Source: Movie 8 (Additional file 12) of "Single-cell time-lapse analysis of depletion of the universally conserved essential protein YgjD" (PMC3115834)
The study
The authors put the essential Escherichia coli gene ygjD under an arabinose-inducible promoter, switch it off, and film single cells as they grow into microcolonies. Cells are tracked with software to measure their size, elongation rate and the interval between divisions over successive generations.

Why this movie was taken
It is a comparison for the depletion experiments. Here ygjD is not manipulated: wild-type E. coli MG1655 was precultured in LB medium and placed on an LB agar pad containing 5 µg/ml kanamycin, an antibiotic that inhibits translation, at what the authors give as the minimum inhibitory concentration. Single panel, greyscale transmitted-light images that look like phase contrast (the paper does not name the mode), with no fluorescent marker; cells appear dark. The pad was kept at 37°C. 60 frames, one every 4 min, so about 4 h; no clock is printed. Scale bar 5 µm.

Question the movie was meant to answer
How do wild-type cells grow and divide in the presence of this translation inhibitor, and what is their size over consecutive divisions?

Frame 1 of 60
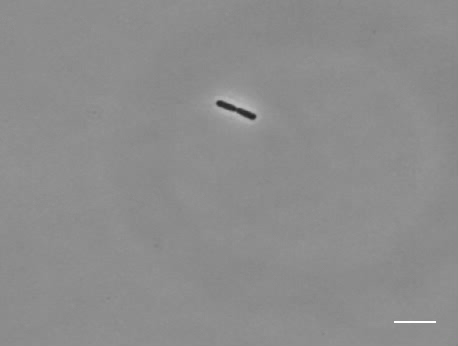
The founder of this colony is an E. coli rod at the very end of division: a deep mid-cell constriction splits a body about 5 µm long into two nearly equal halves of about 2.4 µm. In E. coli, an FtsZ ring positioned between the segregated chromosomes directs the septal wall synthesis that makes such a constriction, while MreB-guided synthesis along the side wall lengthens the rod at constant width. Without a membrane or septum marker, I cannot tell whether the cytoplasms are still joined or the daughters are sealed and merely touching.

Growth and division both draw on the ribosomes. Kanamycin binds the 30S subunit, causing misreading and impaired translocation, so the supply of sound protein falls and faulty protein, some of it bound for the membrane, accumulates. At about the inhibitory concentration, the question is whether elongation slows, whether division keeps pace, and so whether newborn cells become smaller, stay the same or lengthen into filaments. The answer gives a reference for judging whether ygjD loss resembles a general translation block.

For now the cell shows no visible damage: both halves are straight, smooth and evenly dark, so the envelope looks intact. This division was probably prepared largely in drug-free LB, and one frame gives no growth rate.

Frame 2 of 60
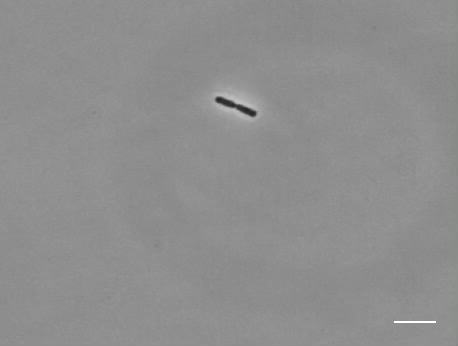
The pair barely grew over these 4 minutes: end to end it measures about 5.3 µm against about 5.1 µm before, a gain of a few percent that is close to the error of reading the cell edges. In drug-free LB at 37°C, E. coli typically doubles in about 20 minutes, so roughly 15% would be expected, close to 0.8 µm here. Elongation therefore looks slow, as would follow if kanamycin were already limiting the ribosomes' output. A lag after transfer to the pad would look the same, and one interval cannot separate the two.

The waist is perhaps slightly sharper, with the new poles a little rounder, which fits septal wall synthesis and pole shaping finishing with division proteins made before plating. The sisters still lie end to end, so separation, which needs amidases to split the shared septal wall, is not visibly complete. Both remain dark and smooth, with no sign of lysis.

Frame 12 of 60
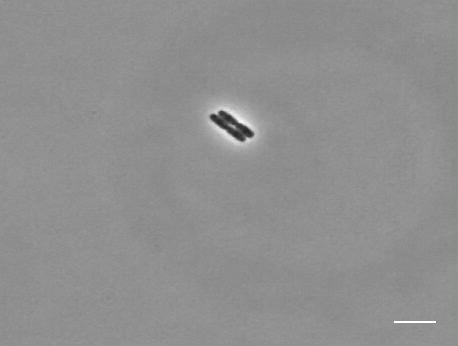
The sisters have separated, doubled in length and reached the next division almost together. Each grew from about 2.5 µm to about 5 µm in 40 minutes, roughly twice the usual doubling time in drug-free LB, and each now has a clear mid-cell waist. The rise was not even: the sisters had reached only about 3.2 µm halfway, then lengthened at a pace that would double them in about 30 minutes. A lag after transfer to the pad would give such an acceleration. Kanamycin may also be lowering the output of sound protein, but its share cannot be separated here.

Division has kept pace: both cells constrict centrally at about the founder's length, so they are neither filamenting nor shrinking. This suggests that enough functional division protein accumulates as the cell grows, though some may be inherited from before plating.

The separated poles first slipped past each other, and the elongating rods then slid side by side, probably pushed by growth and held together by surface contact and the pad. I cannot tell whether the new septa are sealed.

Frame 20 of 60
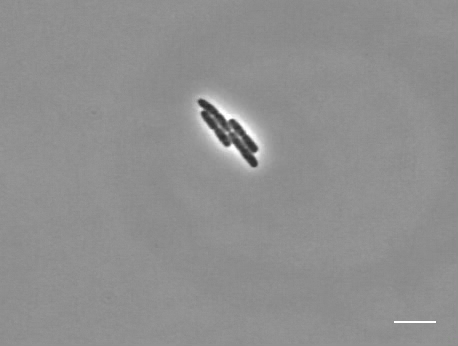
The colony has completed its second round of division and nearly a third growth cycle, with elongation now somewhat faster. The septa left uncertain earlier clearly split into separate poles within 4 to 12 minutes, giving four cells. Each grew from about 2.5 to 5 µm in 32 minutes, against about 40 for the previous doubling. The pace is still rising, so part of the early slowness was probably adjustment to the pad. Translation still seems partly limited, but drug at this dose is not progressively choking growth here.

Shallow mid-cell waists are now appearing, clearest in two or three cells, so constriction is again starting near 5 µm. Size is thus maintained, and division proteins are probably being renewed rather than only inherited.

As the rods lengthened, two cousins came nearly end to end and probably pushed against each other's inner poles, sliding outward past their neighbours. No cell has lysed or visibly stalled.

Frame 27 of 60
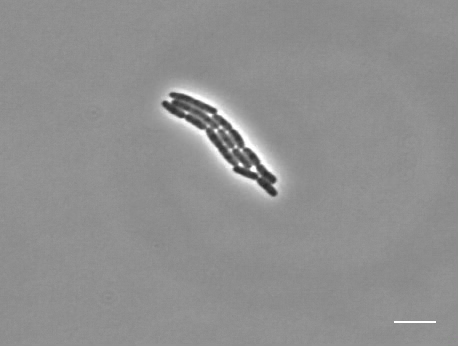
The colony has passed through its third round of division and nearly finished another growth cycle, and it is still speeding up. The four waisted cells became eight within about 4 minutes. Each daughter then roughly doubled in length, from just under 3 µm to about 5.5–6 µm, in about 24 minutes, against 32 and 40 for the earlier cycles. That approaches drug-free growth without quite reaching it: in this study's film of MG1655 without drug the colony settles to a doubling about every 20 minutes. Much of the early slowness was therefore transient. Recovery from plating and adjustment to the drug are both possible causes, and a modest kanamycin drag may remain.

Several cells, clearest toward one end of the colony, are now splitting at mid-cell, while others show only shallow waists, so synchrony is loosening. Division comes at a slightly greater length than before, as is known for faster-growing E. coli, rather than by failed septation.

Elongating neighbours push on one another: one end daughter swung outward, then settled alongside its relatives, and the newest sister pair is kinking at its septum. No cell has lysed.

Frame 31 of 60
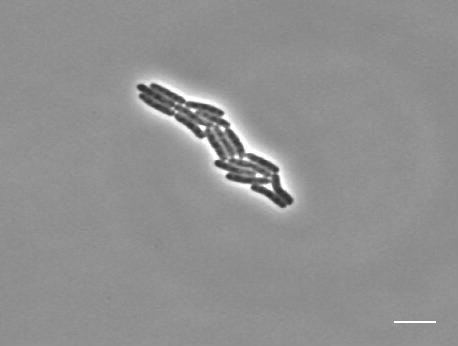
The colony has finished its fourth round of division, and its roughly 16 cells are now elongating at a steady pace. The cells that lagged at frame 27 separated within about 4 to 8 minutes, so the loss of synchrony is still small. One well-resolved sister pair grew from about 5.8 µm combined to about 9 µm in 16 minutes, implying a doubling time of 25 to 27 minutes. That is close to the previous cycle, so the earlier acceleration seems to be levelling off. Kanamycin still shows no growing effect here; translation evidently supports wall synthesis and septation.

Most daughters are now 4 to 4.6 µm long without clear waists, fitting the middle of a cycle.

The once smooth ribbon has broken into stacks of parallel cells set at angles. Elongating cells probably push end to end, and the files buckle at new septa, where sisters are only loosely joined. At one tip a cell is visibly bent, probably by its neighbours' poles. No cell has lysed.

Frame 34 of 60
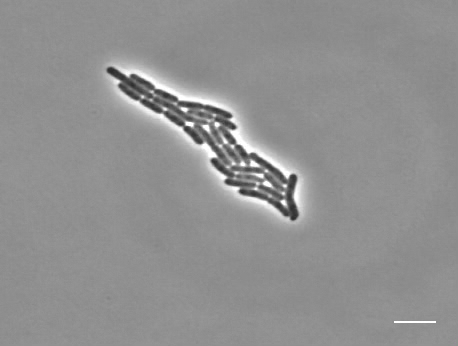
The colony has gone through most of its fifth round of division, rising from about 16 cells to nearly 30. Most cells grew to about 5–6 µm and then split at mid-cell within the last 4 to 8 minutes, leaving daughters of about 2.8–3.2 µm, close to newborn size in the two previous rounds. This round comes roughly 20–24 minutes after the last, so growth and septation remain coupled. Kanamycin still causes no evident shrinking, filamentation or slowdown, and division proteins are very probably being made anew after this many generations.

Timing has loosened further: the files at one end split first, while a few cells at the other end, including the bent one, are still apparently undivided at about 5 µm. These look like late dividers, not failed ones.

The bent cell has lengthened and swung across the ends of its neighbours, probably pushed by their advancing poles; its continued elongation suggests that the bend is mechanical rather than damage. No cell has lysed.

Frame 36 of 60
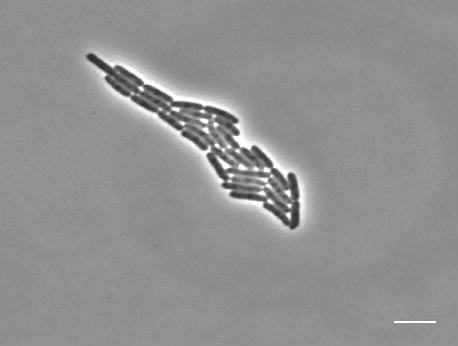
The colony has essentially completed its fifth round of division, reaching about 32 cells, and is now mainly elongating. The laggards were indeed late, not failed: the bent cell has separated into two nearly straight daughters of about 3 µm, and a long undivided neighbour beside it has also split. Because the bent cell parted at its kink, the bend probably marked a septum already weakening and acting as a hinge, which refines my earlier reading of simple bending by neighbours.

Well-resolved daughters from the earlier divisions lengthened from about 3.5 to 4.1 µm in 8 minutes. That implies a doubling time of very roughly 30 minutes, not distinguishable from the last two cycles at this precision. Kanamycin therefore still shows no growing toll on wall synthesis or septation.

Growth of end-to-end files extends the colony by about a tenth, while cells near its middle rotate into steeper angles and gaps open at their junctions, probably as compressed files buckle. No cell has lysed.

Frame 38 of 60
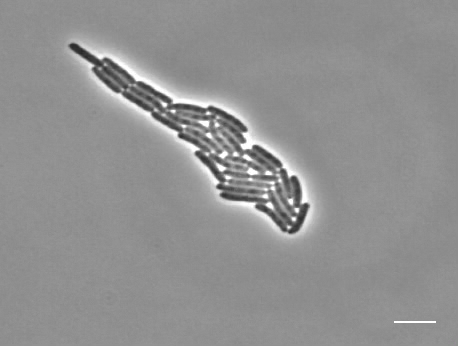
The colony is mainly in the elongation phase of its sixth growth cycle, and the first clear split since the laggards has appeared. Several well-resolved rods gained roughly a fifth to a third in length over 8 minutes; one at the edge of the parallel stack went from about 4.3 to 5.7 µm. That suggests doubling times of roughly 20–30 minutes for these exposed rods. The area covered by the colony grew by about a fifth, a doubling in about 29 minutes against 25 around frames 27–33, so growth as a whole may be starting to slow.

In the same stack, an inner rod grew from about 5.3 to 6.5 µm and separated at its middle into two daughters of about 3.2 µm. Septation is therefore still central and complete at a size close to earlier rounds, while its neighbours remain undivided, so synchrony keeps loosening.

Growth probably sets up compression that the rods relieve by bending and rotating: several edge cells are now curved, and a pair at the colony's middle has turned nearly parallel to the stack. The hinged daughters have kinked further apart. No cell has lysed.

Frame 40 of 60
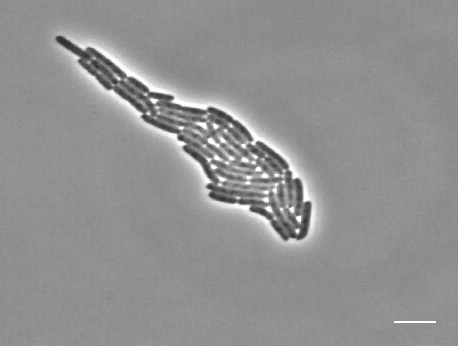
The colony has moved into its sixth round of division, now spread across several files rather than confined to one early cell. The outer rod of the parallel stack, about 5.6 µm long 8 minutes ago, first narrowed at its middle and then parted into daughters of about 3.3–3.5 µm. A rod of about 5 µm along the upper flank gave daughters of roughly 3 µm, and other flank cells are splitting or have split. This is about 24 minutes after the main fifth wave and at similar sizes, so kanamycin still does not uncouple septation from growth. The single leading rod and several others remain undivided.

New septa again act as hinges: the flank pair kinked as it separated, and one daughter swung outward, probably pushed by elongating neighbours. An apparently undivided edge rod has lengthened from about 4.7 to 5.9 µm while curving into an S, suggesting load rather than damage. Neighbouring files have closed the notch between them, so growth is also thickening the colony. No lysis is visible.

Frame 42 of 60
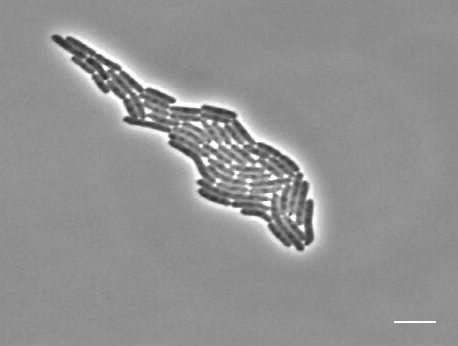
The sixth round of division is spreading through most of the colony while daughters already born elongate again, though not all at the same pace. Near the leading tip, a rod of about 5.6 µm has split into daughters of roughly 3.3 and 3.9 µm. Others behind it have split too, and extra junctions now break up several long inner rods. One exposed flank daughter grew from about 2.7 to 3.5 µm in 8 minutes, a doubling time in the low twenties of minutes. The colony's area, however, doubles in about 30 minutes, against 25 around frame 31, so other cells must be slower. The former lone leader is one of them: it stays near 5 µm and undivided. A growing cost of kanamycin is now possible.

The new junctions reshape the colony. The leading member of the tip pair slid forward along the former leader, nearly drawing level, probably driven from behind by elongating cells. A short file nearby broke into offset pieces, and the arched upper-flank pair folded sharply at its junction. The S-shaped edge rod, now about 6.3 µm end to end, still lacks a clear gap; it is probably a late divider, though its bend could hide a septum. No lysis is visible.

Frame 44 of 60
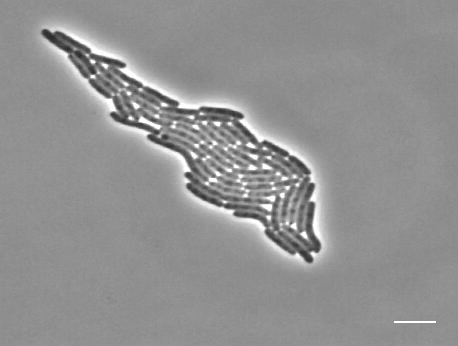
The sixth round of division is nearly over, and the colony is again mostly in elongation. Two exposed rods, on the upper flank and at the leading tip, lengthened from about 4.1 to 5.1 µm and from 3.7 to 4.6 µm in 8 minutes, doubling times near 25 minutes. They are among the faster cells: the colony's area doubles in about 31 minutes, and the former lone leader beside the growing tip rod remains near 5 µm. Translation under kanamycin therefore still supports growth, but unevenly and more slowly overall than around frame 31. Another flank rod, about 6 µm long, constricted and then split into daughters of roughly 3 µm, so septation keeps pace in growing cells.

Their growth lengthened the colony by about 8%. Behind the tip, a young daughter swung outward at one pole, probably levered by elongating neighbours, while sliding rods closed one central gap as another briefly opened. The curved rod at the opposite end bent further, as expected under compression.

The S-shaped rod now spans about 7 µm without a clear gap. It may be a late divider or a sister pair with a septum hidden at the bend, so I would not call it a filament. No lysis is visible.

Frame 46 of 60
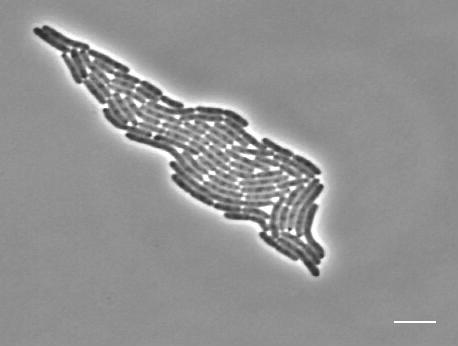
The colony is entering its seventh round of division while most cells still elongate. The upper-flank rod measured at about 5.1 µm last time has split centrally into daughters of roughly 3 µm. If it is the daughter born near frame 40, its cycle took about 24 minutes. A flank rod nearer the leading tip, about 5 µm long, first narrowed and then parted into daughters of about 2.8 µm. Newborn size therefore still resembles that of earlier rounds, so kanamycin is neither shrinking the cells nor generally blocking septation.

Growth is increasingly uneven. The daughter levered outward behind the tip has swung back against its neighbours while growing from about 4.2 to 5.2 µm, a doubling time near 26 minutes. Yet the colony's area now doubles in about 33 minutes, and the lower member of the tip pair, the former leader, still measures about 5 µm without a waist. On the opposite flank, a rod folded at a new junction and closed the gap behind it, probably pressed by its neighbours.

The S-shaped rod now traces roughly 8 µm without a clear gap. A delayed division is more plausible, but its inner end is hard to separate from its neighbours. No lysis is visible.

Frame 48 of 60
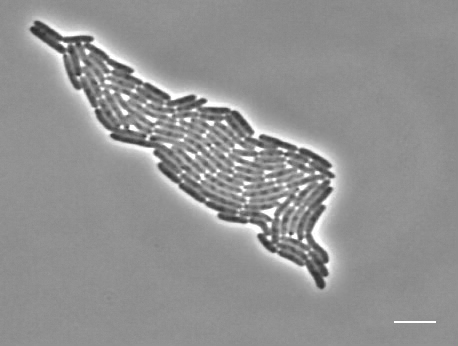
The seventh round of division is now running along both flanks, again at the usual size, while overall growth slows. The upper member of the tip pair curved, then parted into daughters of about 3.5–4 µm. The rod that had swung back behind it split into daughters of about 3.1 µm, and a lower-flank rod of about 5.7 µm gave daughters near 3.5 µm. Flank cells still between divisions grew from roughly 3.5–3.9 to 4.3–4.6 µm, a doubling time of 25–30 minutes, but the colony's area takes about 34 minutes to double. Beside the freshly divided tip rod, the lower tip cell has stayed at about 5 µm, neither lengthening nor constricting. Cells sharing a pad thus differ strongly, as expected if damage from kanamycin builds up unequally, although the cause is not reported here.

The new junctions yield as hinges: the rear tip daughter pivoted outward, and a young upper-flank cell swung away from the colony, probably levered by elongating neighbours.

The S-shaped rod's outer part is now straight for about 5.5 µm before it turns in among its neighbours, still without a clear gap. Its division is delayed or hidden, and cannot be settled here. No lysis is visible.

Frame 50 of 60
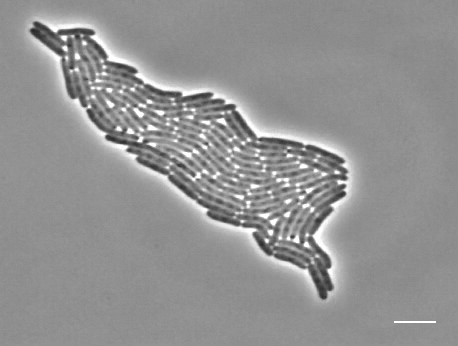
The colony is mostly elongating again, with few clear new splits along its exposed edge, and it grows more slowly than before. Six well-resolved flank cells each lengthened by about 15–20% in 8 minutes; the rear tip daughter went from about 3.5 to 4.2 µm, and two rods on the upper flank from 4.5 to 5.5 µm and from 4.2 to 5.0 µm, doubling times of roughly 27–32 minutes. The colony's area now needs about 36 minutes, and both exposed and interior regions expand slowly, with local patches close to rest. The lower tip cell is still 5 µm long, unchanged for at least 12 minutes. A late drag from kanamycin is therefore likely, though crowding or pad conditions could add to it. A lower-flank rod near the tip appears to have divided, although neighbours now cover its inner end.

Growth is now widening the colony more than lengthening it: end-to-end length rose only about 2–3%, while one side bulges and lower-flank cells slide outward. Behind the tip, steeply turned rods probably push the rear daughter outward, leaving it lying across their poles; the swung-out upper-flank cell has settled back. Dark points at crowded junctions might be cell ends beginning to overlap, or dense material at the poles. The S-shaped rod remains unresolved. No lysis is visible.

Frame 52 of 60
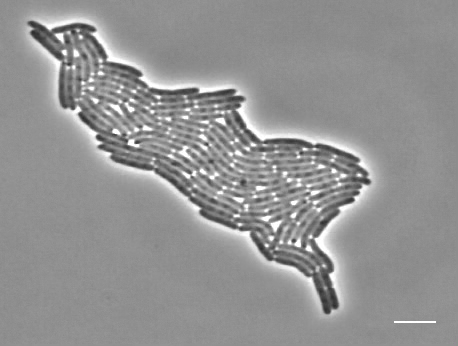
The colony is still mainly elongating, and its next divisions are beginning locally. An upper-flank rod in the colony's notch, about 4.5 µm long earlier, has separated into staggered daughters of roughly 2.5 µm, and a neighbour behind it probably split too. The daughters are slightly small, but still near newborn size. The rear tip daughter grew from about 4.3 to 5.2 µm, a doubling time near 29 minutes, but this is one of the fast cells. The colony's area now doubles in about 39 minutes, and next to it the lower tip cell has not lengthened from 5 µm. Mid-cell narrowing now shows in the pair at the opposite tip.

Growth inside the colony has pushed the parallel rods of the bulging side outward by almost 3 µm, while lower-flank rods slid apart into steps. The rear tip daughter has bowed over the cells beneath it, probably pressed by their poles.

New dark spots have appeared in the packed interior, and an older one near the bulge's base persists. Poles may be tilting or overlapping under compression, possibly an early step toward a second layer. But an exposed rod between the bulge and the tail also carries a dense spot near mid-cell, so some spots could be protein inclusions; aminoglycosides are known to make proteins misfold and aggregate in E. coli (PMC4726795). A single focal plane cannot decide. No lysis is visible.

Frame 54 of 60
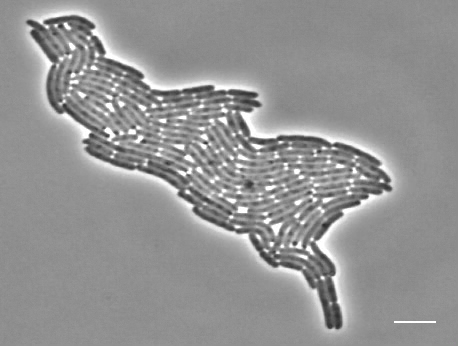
The colony is still elongating, but slowly, and the division foreseen at the tip opposite the leading end is now under way. There, one rod of the narrowed pair has parted into daughters of about 2.7 and 3 µm; its partner grew from about 4.7 to 5.7 µm and shows a waist. This is roughly a 29-minute doubling, and septation is again central and at the usual size. Two long rods on the bulge's upper edge gained only about 10%, to 6.1–6.5 µm, without a clear split. Their slow gain fits the whole colony, whose area now takes about 41 minutes to double. Some cells barely grow at all: the lower tip cell is still just under 5 µm, and the exposed rod with the dense spot stays near 4.2 µm.

Growth pushed the bulge out by another 2.6 µm. The inner notch daughter pivoted to lie along the bulge's edge, while flank rods behind the leading tip bowed outward, probably buckling under end-on load. The upper tip cell, which had slid ahead of its stalled neighbour, has folded at its middle, with its outer half hinging away.

The large interior dark spot has widened, supporting a cell tilting or overlapping there; another spot faded, so some are transient. No lysis is visible.

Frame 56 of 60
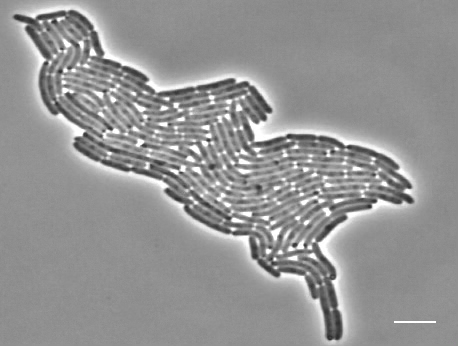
The colony is still elongating, and two late cells have now divided. One long rod on the bulge's upper edge, about 6.4 µm long, split near its middle into daughters of about 3.2–3.6 µm, so late division, not failed septation, explains its length. Its neighbour reached about 6.8 µm, still without a clear gap. The bowed rear daughter at the leading tip, first seen separate about 32 minutes ago, also parted into two cells of roughly 3.6 µm. That cycle is slightly longer and the products slightly larger than usual. The colony's area now doubles in about 43 minutes, and the lower tip cell, at about 4.8 µm, has gone some 36 minutes without measurable elongation or a waist. Growth is thus failing in some cells while neighbours go on dividing, a pattern that cumulative kanamycin damage could produce.

Growth carried the bulge's tip outward by about 3 µm in two similar steps. In the notch, the upper flank's end cells pivoted together by roughly 45° while lengthening only slightly; probably rods beneath lifted their inner poles, with junctions again acting as hinges.

The large interior spot has narrowed rather than kept widening, which weakens the case for steady progress toward a second layer, although another spot darkened nearby. No lysis is visible.

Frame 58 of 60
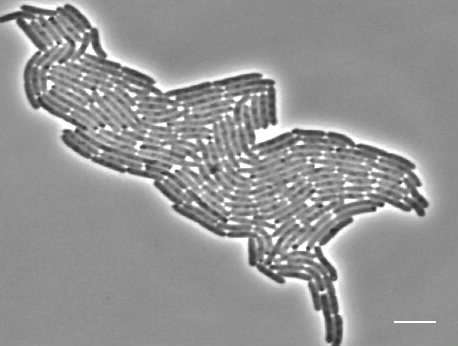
The colony is still elongating and becoming more tightly aligned, but it now divides its growth very unequally among cells. The exposed rod of the notch group lengthened from about 3.8 to 4.6 µm in 8 minutes, roughly a 29-minute doubling, whereas the colony's area takes about 44 minutes. Over the last 16 minutes roughly a quarter of the colony expanded more slowly than one doubling in 80 minutes, in patches of neighbouring cells at the edge and in the interior. The exposed rod with the dense spot has gained less than 1 µm in half an hour, and the curved cell at the root of the tail stays near 4.6–4.9 µm. The other long rod on the bulge's upper edge reached about 7.4 µm and now seems to narrow near its middle, which favours late division over filamentation, though no clear gap has opened.

The notch group pivoted another 35° or so, in two steps, until it stood almost perpendicular to the upper flank. The flank's files advanced nearly 3 µm while the group's free poles moved less. That suggests the files pushed the attached poles outward, refining my earlier idea of lifting from beneath.

The large interior dark spot faded and then vanished, so it was not a lasting step toward a second layer; the one nearer the notch persists. No lysis is visible.

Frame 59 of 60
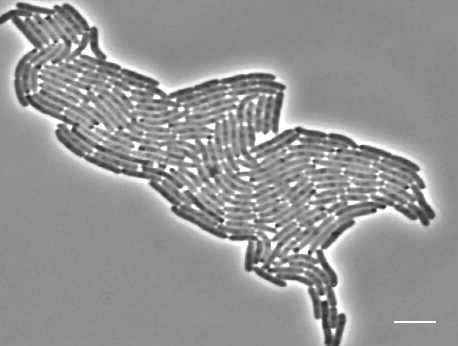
The colony is still growing outward and has no clear new round of division in these 4 minutes. The long rod on the bulge's upper edge remains near 7.5 µm end to end, but its mid-cell waist is clearer and slightly kinked. It now looks like two cells of about 3.7 µm meeting at a septum, which further favours late division over filamentation, although no open gap shows. Four minutes is too short to detect a small kanamycin effect on growth rate.

Combined elongation of the packed files moved the bulge's tip about 1.5 µm and the upper flank's end about as far. The notch group turned roughly another 10–15° as its attached poles were carried outward while its free poles slid mainly along the notch, supporting a push from the advancing files. On the narrow tail beside the bulge, an end rod splayed away from its parallel neighbour, probably levered at its pole.

The dark spot near the notch persists, but does not establish a second layer. No lysis is visible.

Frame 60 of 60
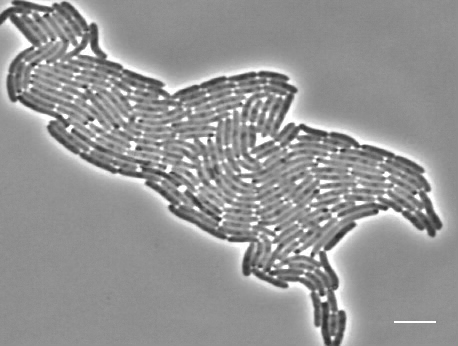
The colony ends the movie still growing and dividing, though at about half its best rate, and the late division on the bulge's upper edge has now resolved. The long rod's waist has become a stepped junction between cells of about 3.7–4 µm, so this was late division, not filamentation. At the notch, two neighbouring rods along the bulge's edge have broken at fresh junctions. Their outer daughters, about 2.8 µm long, pivoted up toward the notch group, probably because packed files bent them at the new septa.

Growth carried the bulge's tip and the upper flank's end outward by another 1.4 µm or so. The notch group turned a further 10–15°, again with its attached poles leading. The lower tip cell remains undivided at about 5 µm, and the exposed rod with the dense spot is still only about 4.7 µm.

Over 4 hours, kanamycin at the nominal inhibitory dose neither stopped the colony nor progressively shrank its dividing cells, and no lysis is visible. But the colony's doubling time rose from about 24 to about 45 minutes in the second half of the film, and some cells stopped elongating without dividing. In this study's drug-free film a colony of MG1655 kept doubling about every 20 minutes to a similar size, so slow accumulation of kanamycin damage is the likeliest cause, with one colony each as the limit. The movie therefore shows size maintenance under partial, uneven inhibition, and cannot predict the effect of a strong translation block.

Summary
Each *E. coli* rod lengthens by adding wall along its sides, then builds a mid-cell septum that becomes two new poles. Both processes depend on the ribosomes that kanamycin targets. The founder was finishing division at 0 min. Its daughters needed about 40 min to double (frame 12, 44 min), slowly at first and then faster. The next two doublings took about 32 and 24 min (frames 20 and 27, 76 and 104 min). About 32 cells were present by 140 min (frame 36). Division synchrony then loosened and growth slowed: the colony's area doubled in about 25 min around frames 27–33, 30 min by frame 40, 36 min by frame 49 and 43–45 min at the end. Some edge cells still doubled in 25–30 min, while others stopped elongating.

Rods typically split centrally at 5–6.5 µm into daughters of about 2.5–3.6 µm. A few divided late, at up to about 7.5 µm, and one edge rod reached roughly 8 µm without a visible gap (frame 46). Growing files buckled at new septa, turning a thin ribbon (frame 31) into a mosaic of aligned patches with a broad bulge (frames 52 and 60). At 236 min the colony was still enlarging and partly outside the field, with no visible lysis.

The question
The movie answers it fairly well for size and shows a two-phase growth response. Dividing cells neither shrank progressively nor generally filamented, and newborns remained near 3 µm, slightly longer once growth sped up (frames 12, 20, 27, 34, 40, 48 and 60). Growth accelerated until about frame 25, then declined to about half its best rate.

In the same study's drug-free film, MG1655 on LB with glucose settled to a doubling about every 20 min and held it to a colony area similar to the final one here. Crowding alone therefore does not explain the late slowing, and a kanamycin drag is likely. Only one colony per condition was compared and the pads were not identical, so the size of the effect is uncertain. A strong translation block still cannot be predicted.

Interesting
1. Growth became very uneven. A cell at the leading tip stayed at about 5 µm, without dividing, from about frame 40 to the end, beside a neighbour that kept growing and dividing; other exposed cells nearly stalled too (frames 50–60). By frames 54–58 roughly a quarter of the colony grew slower than one doubling in 80 min, against 2–3% in the drug-free film, at the edge as well as inside. Unequal drug uptake or inherited damage could explain it. The stalling is fairly certain, the cause is not. Lineage tracking with a translation reporter, several colonies and a dose series would test this.

2. Dark spots appeared in the crowded interior and inside a slow exposed rod (frames 50–60). They may be tilted or overlapping poles, or protein aggregates, which aminoglycosides are known to cause (PMC4726795). In other work, colony area growth also falls when cells invade the agarose (PMC4208374), but no second layer is visible here. Confidence is low. Imaging in depth with an aggregate-binding chaperone marker would separate these.

3. Growth accelerated over the first three cycles despite the drug. Drug-free films show some early slowness as well, so recovery from plating is likely, with adjustment to the drug possible. Preadapted cells on pads with and without drug would separate these.

4. New septa repeatedly acted as hinges, as in the bent cell (frames 31–36) and the notch group (frames 56–60), so division timing may help shape the colony. The folding is clear, but the forces are inferred. Labelling septa and membranes, delaying septum splitting with amidase mutants, and varying pad stiffness would test this.

